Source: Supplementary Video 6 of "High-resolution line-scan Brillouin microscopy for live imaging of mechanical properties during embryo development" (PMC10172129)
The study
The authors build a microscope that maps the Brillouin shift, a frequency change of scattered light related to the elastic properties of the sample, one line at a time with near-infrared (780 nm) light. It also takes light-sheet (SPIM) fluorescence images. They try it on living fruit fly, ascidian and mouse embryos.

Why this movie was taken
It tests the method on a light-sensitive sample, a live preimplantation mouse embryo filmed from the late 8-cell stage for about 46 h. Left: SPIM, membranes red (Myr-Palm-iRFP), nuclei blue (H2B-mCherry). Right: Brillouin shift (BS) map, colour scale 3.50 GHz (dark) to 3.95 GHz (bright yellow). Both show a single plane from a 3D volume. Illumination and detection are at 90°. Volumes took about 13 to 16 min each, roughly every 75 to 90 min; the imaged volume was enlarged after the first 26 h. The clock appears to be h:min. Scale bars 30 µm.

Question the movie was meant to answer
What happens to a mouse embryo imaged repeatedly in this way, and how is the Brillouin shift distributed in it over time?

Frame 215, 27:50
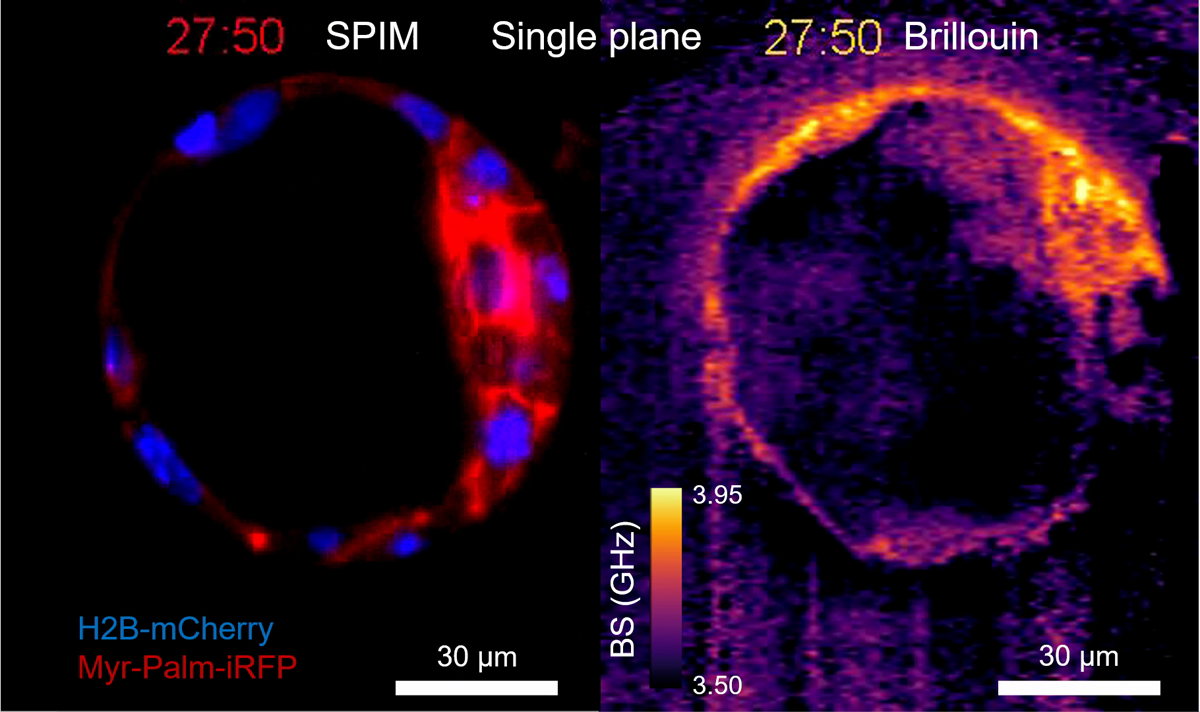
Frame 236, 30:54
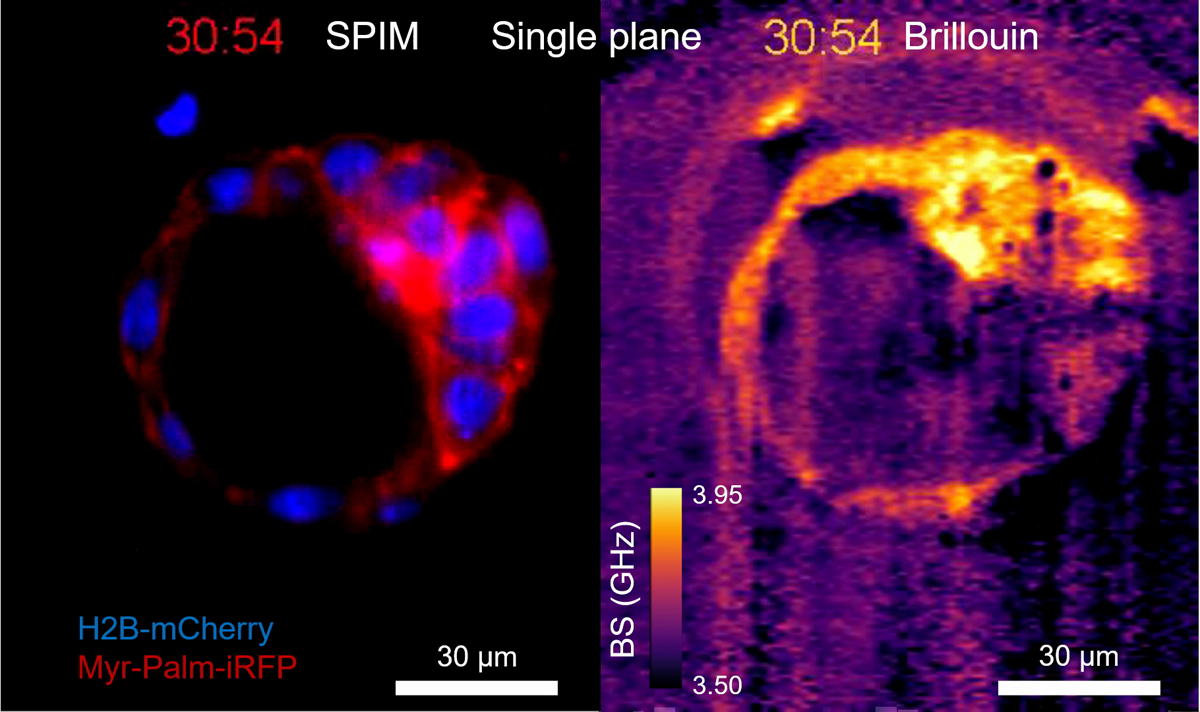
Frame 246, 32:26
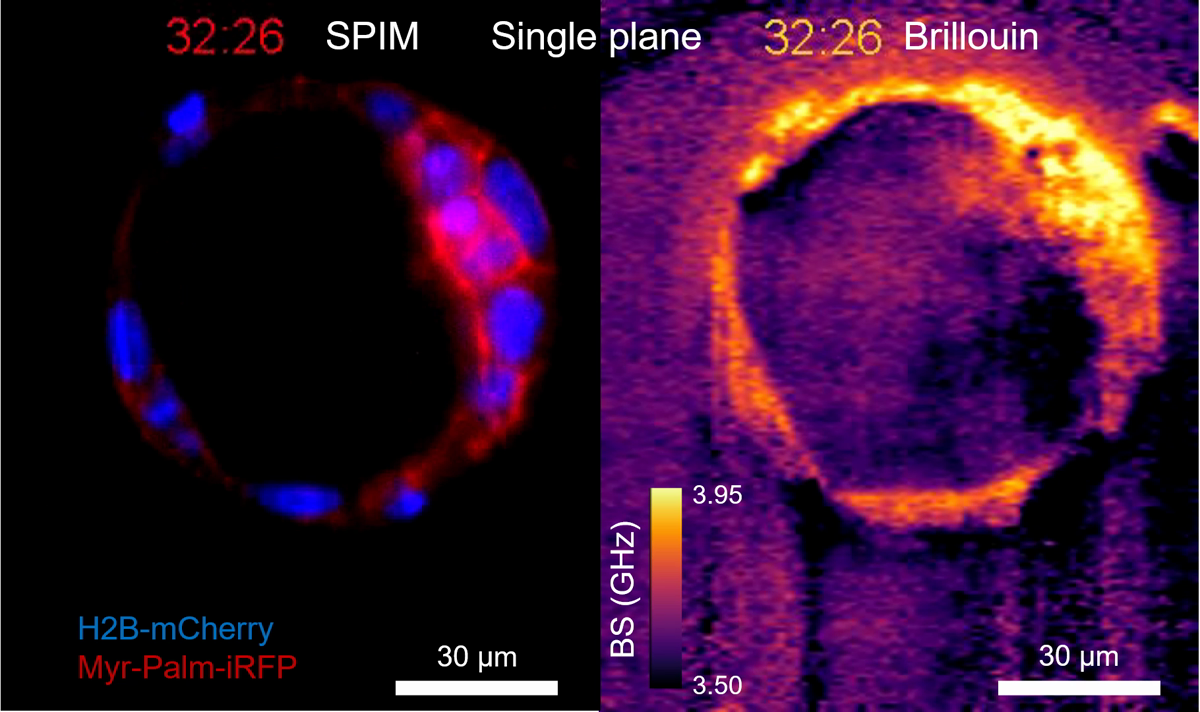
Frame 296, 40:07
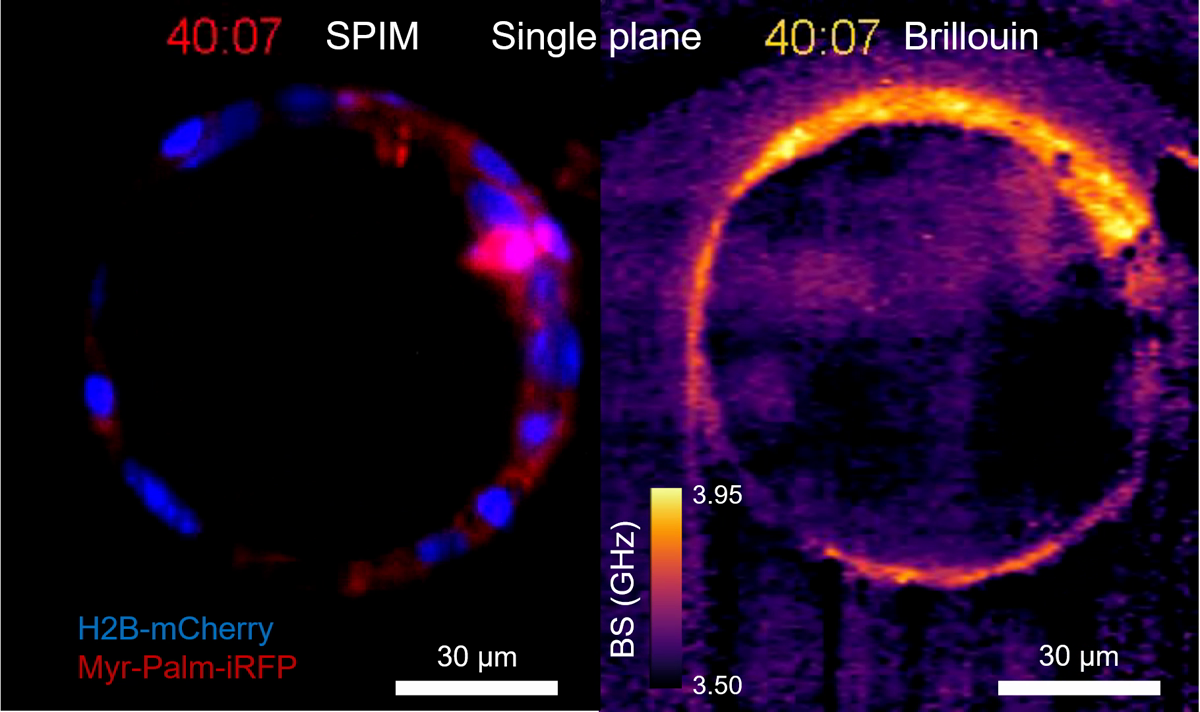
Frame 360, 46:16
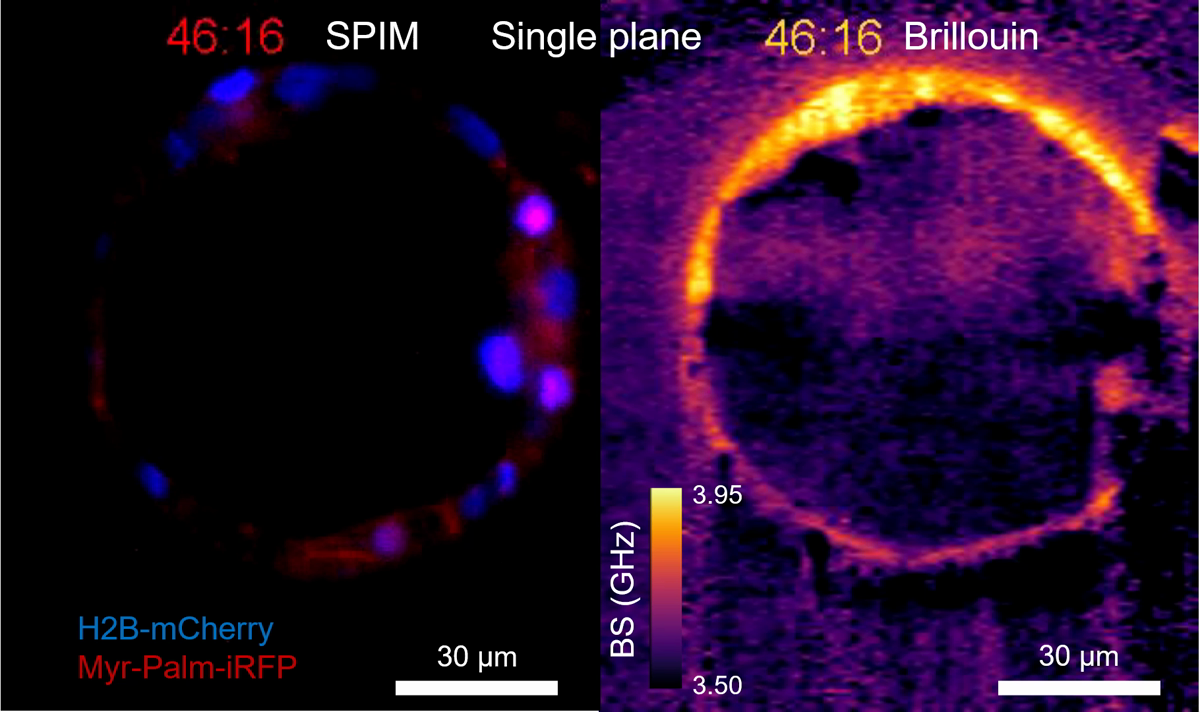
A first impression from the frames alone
The inner cell mass appears to be lost or scattered while the trophectoderm keeps pumping. Frames: a thick cell cluster at 35:31 thins to a layer with one membrane-bright clump at 40:07. By 41:40 that clump is a small bright cell in the wall, and no thick cluster is evident at 46:16. The notes report dispersed membrane-bright cells and chromatin fragments in a projection, which argues against rotation alone. Knowledge: some inner-cell death is normal in late blastocysts, but losing the mass is not. Inference: survival and expansion can hide a selective inner-lineage defect, so a well-expanded blastocyst may be a poor test of phototoxicity. Spreading under pressure could contribute.

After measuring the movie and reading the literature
Filmed mouse blastocyst loses its compact inner mass
In one filmed mouse embryo that its authors present as developing normally, the compact clump of inner cells is no longer seen as one mass after about 40 hours and bright bodies lie scattered instead, while the outer shell still contracts and re-expands.

Missing first: there is no death or fate marker in this film, no tracked volume, no second filmed embryo and no light-control group. Cause and cell fate are therefore untested.

A late mouse blastocyst carries a compact inner cell mass on one side of its cavity. In this embryo (n = 1) tissue lying more than 12 um inside the outline measures 379-725 um2 at 8 of 8 late time points up to 38:35, and 10-116 um2 at 5 of 5 from 40:07, at every threshold tried. Contracted states of similar diameter give 725, 627 and 379 um2 before and 10 um2 afterwards, though only one contracted state exists afterwards. In the projection of the same embryo the brightest fifth of membrane signal forms 5-12 pieces before and 13-18 after, and rounded bright bodies appear over the field.

Several measurements speak against a sudden, total loss. The largest bright component had already halved by 37:03 and shows no step at 40:07. At 40:07 it still held 0.83 of the brightest 15%. Deep nuclear area overlaps between periods, red spot counts do not change, blue spot counts hardly rise and total projected H2B is flat. Brillouin tissue thickness does not separate the periods. A flattened bright group remains. I therefore claim loss of the compact mass in this embryo, not loss of all inner cells, and I drop the claim of abruptness.

The shell survives: the embryo contracts at 43:12 and returns to 94 um. The authors call this development normal and told a referee that size and cavity oscillation in Videos 5 and 6 indicate proper development. Yet their end-point cuts show only a thin wall, and their imaged example has scattered bright bodies while their unimaged control has a compact bright side.

The strongest evidence against a general light effect is also theirs: three of four imaged embryos were stained, and the one shown has clustered SOX2-positive nuclei and a stated 26 inner cells. The film may be of one of these. Light-sheet power was below about 0.1 mW and Brillouin power below about 15 mW. Published visible-light exposure did not selectively reduce inner cells.

Inner-lineage failure with a surviving shell is known from mutants such as Upf2. My searches (23-27, 30-33, 37) found no report of it for this setting. What remains is modest: in one embryo, a pumping cavity did not show that the inner mass was intact. Tracking nuclei in the original volumes, and fate and caspase staining of imaged and unimaged siblings, would decide it.

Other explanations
(1) Rotation or focus hides the mass. Against: lost in projection and in three orthogonal cuts. My earlier fiducial argument is withdrawn: outside debris shifts by up to 57 px (about 11 um) vertically and lies outside the embryo, and the upper-left nucleus could not be followed reliably. 0.1. (2) Flattening by cavity pressure. Against: no mass returns in the contracted 43:12 state, n = 1. For: Brillouin bright tissue at 43:12 is as large as before, though the thresholds ride on offsets between maps. Alone 0.12. (3) Normal late dispersal, such as primitive endoderm spreading on the wall; right age, and SOX2+ cells in the stained imaged embryo survive. Against: bodies are rounded and the core goes too. Alone 0.15. (4) Bleaching or rescaling: cannot produce the threshold-independent change of shape; saturation does limit the early fragment counts. 0.03. (5) Real loss from culture, mounting or chance rather than light: open. One unimaged control is shown, with a compact bright side region.

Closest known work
Nearest opened outside paper: PMC9687065 (passages): Upf2-null blastocysts have fewer epiblast cells (total and ICM counts not significantly different) and the ICM regresses in outgrowth. Same: inner lineage fails on its own. Differs: mutant, fixed and outgrowth assays. PMC9428105 (passages): daily visible light; blue, green and yellow left ICM number unchanged, red lowered total number without changing the ICM/total ratio; against light killing the ICM selectively, but end-point and other wavelengths. PMC11627504 (passages): cites mouse aneuploid cells dying in the epiblast and tolerated in trophectoderm; its human data show trophectoderm apoptosis. PMC4682972 (passages): scattered or split ICM with 8-shaped hatching in culture; hatching is not seen in this film. PMC10703689 (passages): pulsed Brillouin on mouse zygote and 8-cell. PMC6368326: abstract only. Left as new: a live record of it in one imaged embryo described in print as normal.

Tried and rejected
Earlier claim of an abrupt loss in one interval: dropped, since the projection declines gradually. Fiducials as proof against rotation: withdrawn. Brillouin as independent support: measured, not discriminating; the visual thinning in a check is not counted as proof. Spot counts: no useful change. Membrane brightness: saturation and likely rescaling (background 0.01-0.25, then 3.86 at 46:16). Cavity area by hull: outlines missed the left wall. Hulls in a check are clipped at the lower edge in some expanded frames. Nuclear counting in projection: not attempted, overlap.

